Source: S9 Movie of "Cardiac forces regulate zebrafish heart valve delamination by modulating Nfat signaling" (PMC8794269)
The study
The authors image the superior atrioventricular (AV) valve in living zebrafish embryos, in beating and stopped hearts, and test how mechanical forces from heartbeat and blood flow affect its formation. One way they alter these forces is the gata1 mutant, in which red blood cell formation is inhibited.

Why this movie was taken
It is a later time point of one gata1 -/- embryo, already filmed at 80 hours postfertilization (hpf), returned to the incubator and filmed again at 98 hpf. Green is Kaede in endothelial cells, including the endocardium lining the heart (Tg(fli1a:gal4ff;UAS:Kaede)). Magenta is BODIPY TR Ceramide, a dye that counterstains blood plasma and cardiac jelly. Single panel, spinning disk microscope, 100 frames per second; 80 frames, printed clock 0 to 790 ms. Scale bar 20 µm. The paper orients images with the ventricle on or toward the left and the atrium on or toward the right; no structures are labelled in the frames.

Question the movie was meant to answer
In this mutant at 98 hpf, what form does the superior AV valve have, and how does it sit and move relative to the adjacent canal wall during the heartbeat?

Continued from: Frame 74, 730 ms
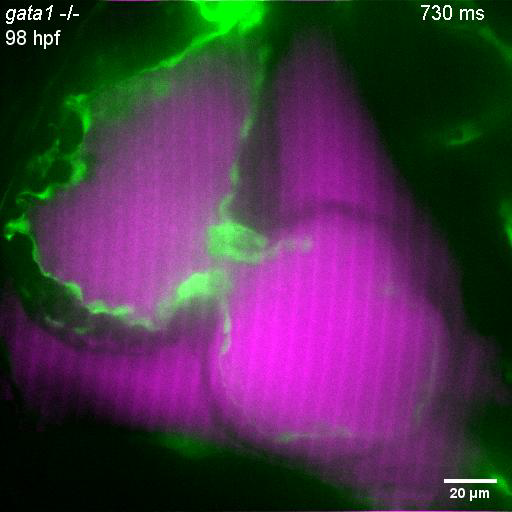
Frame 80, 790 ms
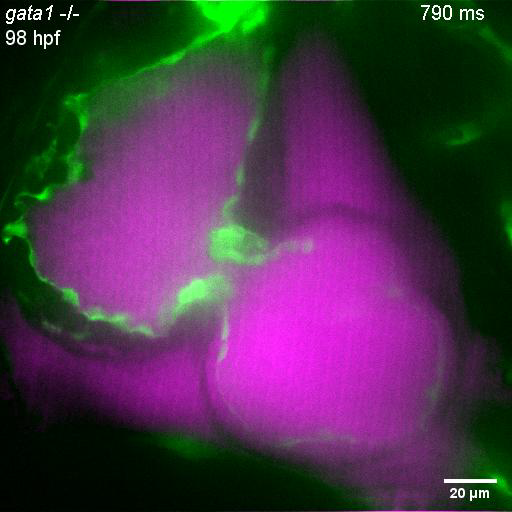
The heart settles into its end-diastolic rest, as it did before about 430 ms, and the clip ends before a third atrial contraction. The ventricle still takes up a little plasma: its floor eases outward about 2–3 µm and the endocardium above the superior mass moves about 2 µm toward the atrium, in small steps without a sudden push. The atrium's floor and sides also edge outward about 1–2 µm, so venous inflow probably now fills both relaxed chambers through the open canal.

The superior mass drifts only about 1 µm, with the canal wall, and the passage stays about 4 µm wide. Its rimmed, dim core becomes clear again, so its fading by 730 ms was probably a slight plane shift. At rest its wall-side layer lies flush on the mass and no cleft shows. Across two beats, this mutant's superior valve stays thick and is carried by the wall, with a narrow notch or slit parting its layers at the ventricular corner during atrial contraction and ventricular systole. That suggests separation has begun but remains shallow, although one plane could miss a wider gap.

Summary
Atrium and ventricle contract in sequence, about every 370 ms, and two endocardial masses gate the canal between them. Atrial contraction begins near 70 ms, is fast at 100 ms, and recurs at 440–470 ms. The plasma it displaces pushes out the ventricular endocardium while the canal is open. As the ventricle begins to contract, the masses converge (closure mostly within 20–40 ms of 100 ms in the first beat, near 500 ms in the second). They stay pressed together while the ventricle probably ejects, to about 270 and 640 ms, and the AV junction travels toward the ventricle. Relaxation parts them near 280 and 650 ms; slow filling and rest follow until the next atrial beat or the clip's end.

With each closure the superior mass is squeezed from a thick oval into a wedge, and with each opening it recovers. It moves in bulk with the canal wall, but its wall-side cell layer hinges slightly away from the rest in every beat. A notch open to the ventricle appears during atrial contraction (80–140 and 460–500 ms), is pressed nearly shut as the masses meet, returns as a slit during systole (170–260 and 540–630 ms) and closes as the ventricle relaxes. Uniformly stained plasma shows neither flow direction nor small leaks.

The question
Largely answered for this plane. At 98 hpf the superior valve is a compact, probably multicellular body about 20 µm long, not a thin free leaflet. It joins endocardium on both sides and is carried by the canal wall. At its ventricular corner, where the arrowhead points, a wall-lining Kaede-positive layer parts from the luminal mass: a notch 3–4 µm deep during atrial contraction and a slit about 8 µm long in systole. Dye there is brighter than in the cells but below the lumen, so plasma probably enters the notch's mouth, while the systolic slit could hold plasma or stained jelly. This is best read as partial, shallow separation. The companion 80 hpf control has a leaflet with a wide plasma-filled space between it and a wall-lining layer, and the same mutant embryo at 80 hpf shows no comparable notch, so separation here appears late and incomplete. Other work reports that the superior leaflet forms when a cell bilayer splits, and that gata1 mutants, with peak wall shear about 3–4 times lower, often have delamination errors and thick valves at 4 days (PMC13025464). This single embryo fits that pattern but cannot prove that low shear is the cause, and one plane could miss a wider gap or exaggerate a narrow one.

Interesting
1. The superior mass has a dim core enclosed by Kaede-positive cells toward the atrium, clearest with the canal open. It returns in both beats and a similar core is present in this embryo at 80 hpf, so it is a lasting feature distinct from the beat-dependent slit. It could be matrix, Kaede-negative cells or a closed fold. Its recurrence is fairly certain, its identity is not. Membrane and nuclear reporters, matrix staining and stopped-heart z-stacks would distinguish these.

2. The atrium enlarges as ventricular contraction draws the AV junction away, so traction may aid venous refilling. The coincidence is clear; causation is only moderately likely. Tracking both chambers and venous flow in 3D, then selectively silencing ventricular contraction, would test it.

3. The layers part most clearly when atrial inflow stretches the canal or ventricular pressure rises, and meet again at rest. Repeated peeling might help extend the split, or might merely reveal one already made by the cells. Confidence is low. Filming this corner hourly in 3D, with and without a brief stop of the heartbeat, would separate these.

